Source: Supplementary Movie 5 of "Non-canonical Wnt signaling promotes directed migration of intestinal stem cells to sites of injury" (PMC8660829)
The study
The authors image whole intestines dissected from adult female Drosophila and kept alive ex vivo, and test how intestinal stem cells (ISCs) behave with and without tissue damage, caused either by bacterial infection or by a laser wound.

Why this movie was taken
It is the undamaged control for the laser-ablation experiments; no wound is made. A cytoplasmic fluorescent protein (called GFP in the movie description, eYFP in the main text) was expressed in ISCs for four days, using an ISC-specific driver, and is shown in white on black. There is a single panel and no other marker. The gut was embedded in agarose and its posterior midgut (R4 region) imaged on a two-photon microscope with a 20x water objective. Frames are 10 min apart; the printed clock (hours:minutes:seconds) runs from 00:00:00 to 02:20:00. The field is 137 x 137 µm (about 0.27 µm per pixel); no scale bar is seen. The paper uses tissue background as a reference for sample movement.

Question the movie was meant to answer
What do the shape and position of ISCs do over time in an unwounded intestine imaged this way?

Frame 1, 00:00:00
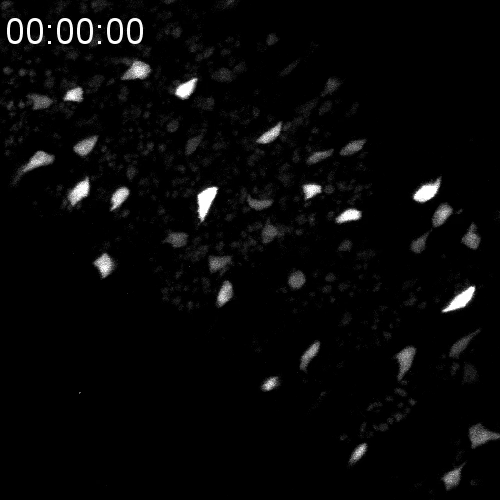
The posterior midgut is a tube of epithelium made mostly of large absorptive enterocytes, with scattered enteroendocrine cells. Small intestinal stem cells (ISCs) sit at its base against the basement membrane and visceral muscle. From other work, ISCs divide slowly in a healthy gut, replacing themselves and producing enteroblasts or enteroendocrine precursors; damaged enterocytes release cytokine and growth-factor signals that speed this up. Here nothing is wounded, so the movie tests whether ISCs hold their shape and place at rest, and whether dissection, agarose or imaging alone disturbs them.

At the start, roughly three dozen labelled ISCs lie dispersed along the gut, mostly singly and well separated, as expected of a quiet epithelium without clusters of fresh progeny. Most are compact teardrops, wedges or spindles about 5–10 µm long, many tapering to a point and a few bearing a short, thin process. Such angular outlines probably reflect cells wedged between enterocyte bases, so a pointed end alone is not evidence of migration. Many long axes lie across the gut tube, perhaps following the circular muscle. Reporter level varies widely between cells, probably through driver activity or depth. The faint granules between them are probably enterocyte autofluorescence, useful as a reference for tissue drift. One frame cannot show movement.

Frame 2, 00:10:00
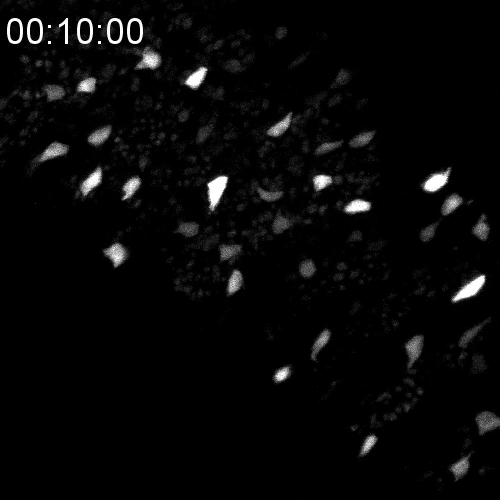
The ISCs hold their places in the epithelium while the whole gut shifts beneath the objective. Every labelled cell, and the faint granules between them, moves about 4 µm in nearly the same direction, so this is tissue drift and not migration. The shift is slightly larger toward one end of the gut segment, by 1–2 µm, so the tube also deforms a little, probably through visceral muscle tone or settling in the agarose.

Relative to their neighbours, the cells keep their spacing and most keep their teardrop or spindle outlines. A few ends look different: one small teardrop now has a narrower, slightly hooked tip, one spindle has a more curved tail, and a dim cell has lost its tapered end. These could be small protrusion adjustments, but a slight change in focal depth would look the same. I see no division or loss, which fits quiescent ISCs, though ten minutes is short.

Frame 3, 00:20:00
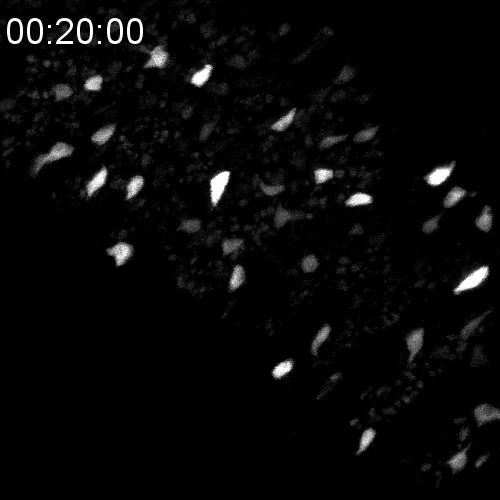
The ISCs still hold their places while the gut around them deforms slightly. Cells at the two ends of the segment shift about 2 µm in different directions, drawing roughly 2% closer along the tube, while spacing across it grows by about 1%. Neighbouring autofluorescent granules follow, so the cells are carried passively, perhaps by visceral muscle shortening, although tilt or settling in the agarose could do the same.

A few ISCs may be adjusting their edges. One near the gut margin now has a thicker, kinked tail, a dim triangular cell shows a clearer side process, and a star-shaped cell has a deeper notch. Because several faint elongated profiles came into view as some granule patches faded, the focal depth has also changed; that could expose existing processes without any protrusion. The cell bodies keep their arrangement, and I see no division or directed migration, consistent with resting ISCs that make at most small local shape changes.

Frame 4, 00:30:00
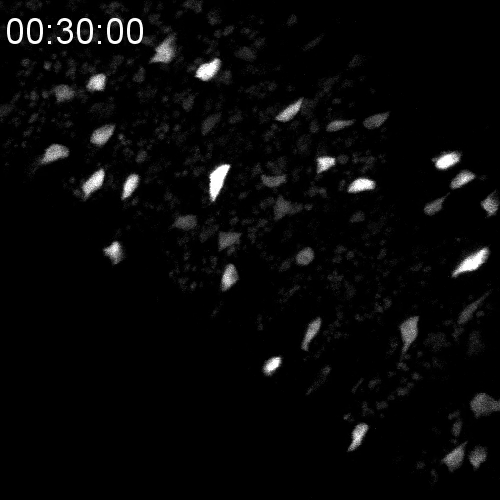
The epithelium stretches across the gut tube and carries the ISCs with it. Cells near opposite margins move several microns apart, so spacing across the tube grows by about 7–10%, while spacing along it falls only 1–2%. This continues the earlier trend, now much more strongly. The movement varies smoothly from cell to cell and adjacent granules follow, so it is passive carriage rather than migration. Circular visceral muscle relaxing could widen the tube this way, as could flattening or settling in the agarose.

Several ISC outlines also change. One cell near the margin loses most of its long tail and a bright one its pointed tip, while a squarish cell gains a sharper corner and a dim cell's fine process becomes clearer. Some of this may be real edge remodelling, but a dim sliver now appears as a full, rounded cell body, so focal depth shifted again. That body is therefore probably not a newborn cell. I see no division, and neighbours keep their order.

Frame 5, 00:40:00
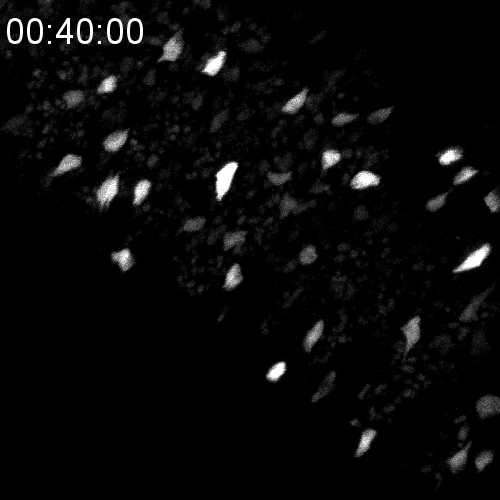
One end of the gut segment now shortens, mainly on one side, while the tube widens a little further, and the ISCs ride with it. At that end, ISCs in the middle and along one margin move about 3–5 µm along the tube toward its centre, whereas those along the opposite margin move about 1.5 µm or less. Spacing along that half falls by roughly 3–5%, but the other half hardly changes, so the whole segment shortens by only about 1%. Spacing across the tube grows by about 3%. Neighbours keep their order and granules move with them, so this is still passive carriage. Such one-sided shortening shears or bends the tube. Longitudinal muscle contracting on one side could cause it, but muscle is not labelled here, and uneven settling or slippage in the agarose would look the same.

A marginal ISC shows a longer tapered tail, a squarish one has rounded, and two spindles have blunter ends. Local edge remodelling could explain these changes, but a faint spindle also became fuller, so focus is still shifting; one cell's newly ragged end may be motion during scanning. I see no division or independent migration.

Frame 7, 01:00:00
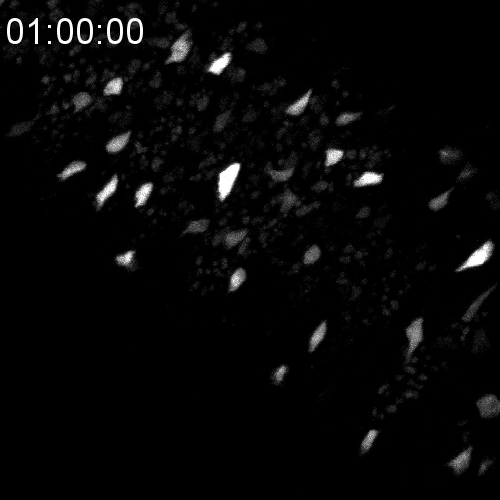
The gut segment has nearly stopped deforming, and the ISCs stay in place within it. Most cells shift only about 1 µm in twenty minutes, and those at the end that moved earlier shift about 2 µm, shortening the tube by roughly 1%. The muscle contraction or agarose settling I proposed is therefore probably easing.

Several ISCs dim or disappear, but this probably isn't cell loss. They lie mainly along both side margins of the gut, and neighbours fade together over two frames without rounding or fragmenting. That pattern fits a curved tube whose sides are slipping out of the imaged depth, although without a second marker I can't exclude loss of an individual cell.

The ragged ISC became a clean, slender spindle within ten minutes, supporting scanning motion as the cause. A nearby cell loses its long tail, through retraction or changed depth. Central ISCs largely keep their wedge and teardrop outlines, with no division or migration, consistent with resting stem cells.

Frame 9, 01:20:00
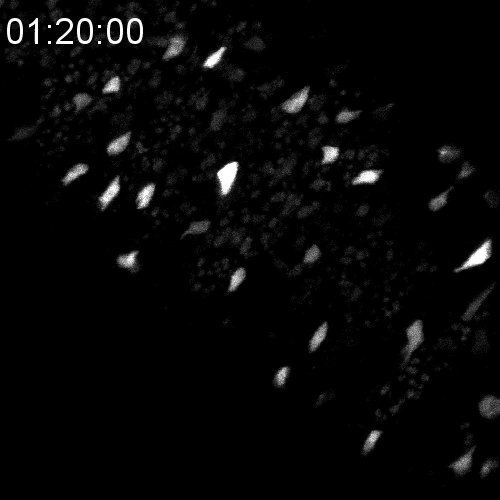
The ISCs stay in their places, and the cells that faded earlier turn out to be still there. Marginal cells dim further at first, then return by 01:20 in the same positions with similar outlines. As they return, three dim central cells vanish together while the granule pattern around them changes. On a curved tube, this is what a shift of the imaged plane to a shallower and then a deeper level would produce. It strengthens the earlier reading against cell loss, and the three central cells have probably left focus too.

Opposite margins slide about 1–2 µm in opposite directions along the gut. Neighbouring ISCs move together, suggesting slight passive shear or twist, perhaps from residual muscle tone, rather than migration.

The brightest central ISC becomes shorter and broader-shouldered, and a dim one's thin tail lengthens over two frames. The tail stays visible through both depth shifts, so it could be a small real protrusion. A bright marginal ISC looks forked at 01:10 but is single again at 01:20, with a finer tip; motion during scanning explains the fork better than branching. I see no division, consistent with resting stem cells.

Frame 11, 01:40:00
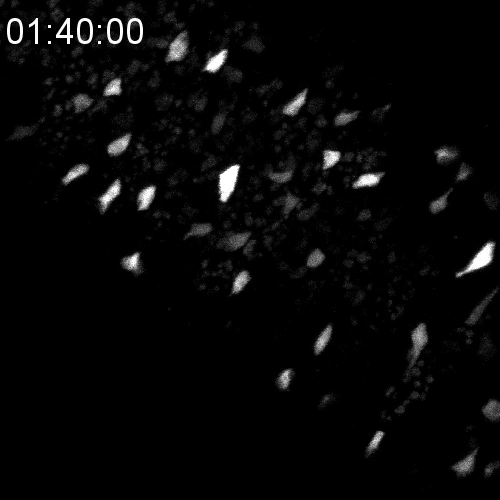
The ISCs remain anchored in the epithelium, and the three central cells that vanished have probably come back. Three dim profiles emerge together there, faint at 01:30 and clearer at 01:40, as the surrounding granules change. Their shared return suggests the same cells re-entering the imaged depth, not death and replacement or new daughters, although their outlines differ and no marker confirms identity.

The segment now slides gently along its length, by about 0.8 µm on average and slightly more at one end than the other. Both margins move in much the same way, so the shear seen by 01:20 has largely stopped, and the cells keep their order.

Shape changes stay small. The brightest ISC becomes fuller and blunter, then longer and angular, undoing its earlier shortening. The dim cell's thin tail is a little shorter but still there, so it is a lasting process. The bright marginal ISC draws its pointed end into a thin process, whose tip now lies about 8 µm from the middle of the cell, against 7 µm at 01:20. The cell also looks fuller, so a depth shift may contribute, but slow local protrusion is plausible. I see no division or migration.

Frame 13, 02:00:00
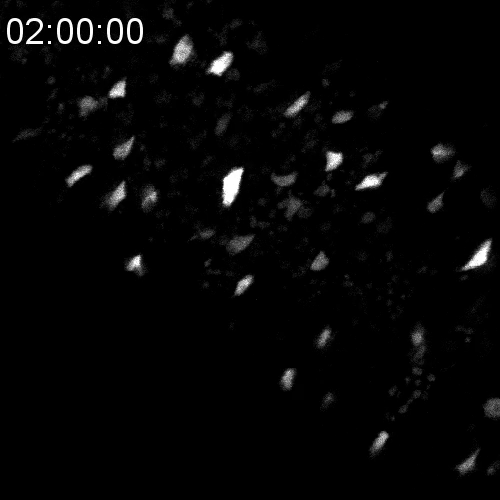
For the first ten minutes the ISCs barely change; then the gut moves under them in a single step between 01:50 and 02:00. Most cells shift about 1–1.5 µm along the tube, while those toward the far end of one margin slip back about 1 µm. Spacing along that margin falls about 2% while the opposite margin changes by less than 1%, so the segment may be bending slightly. An abrupt, uneven longitudinal muscle contraction could do this, and so could sudden slippage in the agarose; steady settling fits less well. Neighbours keep their order, so the ISCs are not migrating.

In the same step, granules fade broadly, a slender cell disappears, one spindle dims and turns ragged, and another cell loses most of its tail. The bright marginal ISC's thin process, still extended at 01:50, all but disappears, while a rounded cell becomes triangular. Such simultaneous changes in scattered cells point to altered depth and perhaps motion during scanning, although some process retraction could be real. I see no division, and the vanished cell probably left focus.

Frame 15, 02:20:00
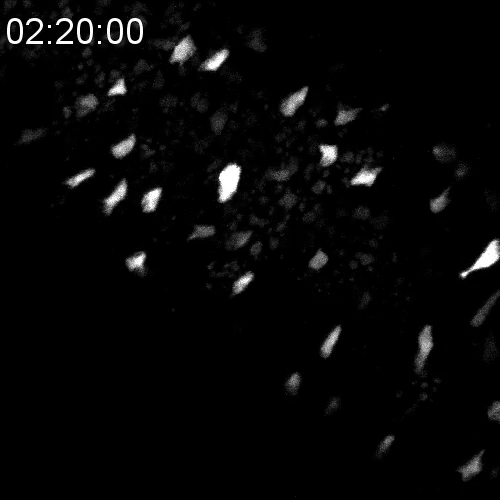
One half of the gut segment lengthens while the ISCs keep their places in it. ISCs in the middle of the segment, toward one margin, move about 1.5–2 µm one way and those toward the far end about 1.5–2 µm the other, lengthening that half by roughly 4–5%. The other half shortens by about 1%, so the segment as a whole lengthens only about 2%, partly undoing its earlier shortening. Neighbours move together, so this is passive carriage. Such a reversal argues against steady settling; longitudinal muscle relaxing or elastic recoil in the agarose could do it.

The slender marginal ISC that vanished is back, supporting lost focus rather than cell loss. Nearby spindles lengthen and brighten as several central and opposite-margin cells dim, so the imaged depth has shifted again. The bright marginal ISC regains its thin process, now with a clear knob at the tip. It reaches about as far from the cell body as it did at 01:50, so an existing process coming back into focus explains its return more simply than regrowth.

Over 140 minutes I see no division or directed migration: these unwounded ISCs stay put, with at most modest local shape changes.

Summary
The posterior midgut epithelium is renewed by small ISCs set among the bases of large enterocytes; from other work, damage signals speed up their division. In this unwounded gut, roughly three dozen dispersed ISCs kept their neighbours for 140 minutes, with no visible division and no cell seen rounding up or fragmenting.

The tissue carrying them did move. It drifted about 4 µm in the first 10 minutes, then widened by about a tenth by 00:30 and shortened unevenly until about 01:00. From first frame to last, spacing across the tube grew by roughly 12–13%. Spacing along it fell about 5% overall, but nearly all of that lay in one half, which shortened by about a sixth. Small shear followed, then a step at 01:50–02:00 and lengthening of one half by 02:20. Muscle tone may have contributed, but muscle was not labelled and settling or slippage in agarose could do the same.

ISC outlines stayed compact, with small changes in tips and tails. Marginal cells faded by 01:10 and several reappeared, though one initially bright cell stayed dim and a few dim ones were not seen clearly again, fitting shifts in imaged depth.

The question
Unwounded ISCs stay in place and largely keep their compact teardrop, wedge or spindle shapes. Comparing 00:00, 01:00 and 02:20 shows the same arrangement of cells, displaced about 6–13 µm overall by drift and tissue deformation that neighbours and autofluorescent granules share. Shape is not perfectly fixed: the brightest central cell becomes blunter, a dim central cell carries a thin tail from about 00:30 on, and a bright marginal cell slowly draws out a thin process.

The movie answers position fairly clearly, ruling out obvious directed migration but not movements of a micron or two within the deforming tissue. It answers shape only partly, because changing depth can hide or reveal processes. In the companion laser-wounded gut, several ISCs put out long, bent, bulb-ended processes within about 40–60 minutes and kept them, which no cell here matches. One gut of each kind cannot show how variable that difference is.

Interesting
1. The bright marginal ISC changes from a spindle at 00:00 to a body with a thin, knob-ended process. Its tip reaches about 6 µm from the middle of the cell at first and 8 µm by 01:50, nearly disappears at 02:00 as the depth jumps, and is back at 8 µm by 02:20. Resting ISCs may probe their surroundings slowly and locally. I am moderately confident the process grew, less so because its brightness and depth changed too. Deep, fast z-stacks with membrane and actin reporters would test this.

2. Two neighbouring ISCs near one margin draw from about 14 to 10 µm apart. They lie in the half of the gut that shortened, and a pair on its opposite margin closes from about 14 to 11 µm, so tissue compression probably explains most of it. My confidence in any independent movement is low. Tracking ISCs in 3D against labelled enterocyte nuclei would separate the two.

3. Many ISCs lie with long axes across the tube, and this persists as the gut deforms. Circular muscle or matrix may orient them, or enterocyte packing may do so. The alignment is fairly clear, its cause unknown. Imaging ISCs with muscle and basement-membrane markers, then relaxing the muscle or disrupting integrin adhesion, would test it.

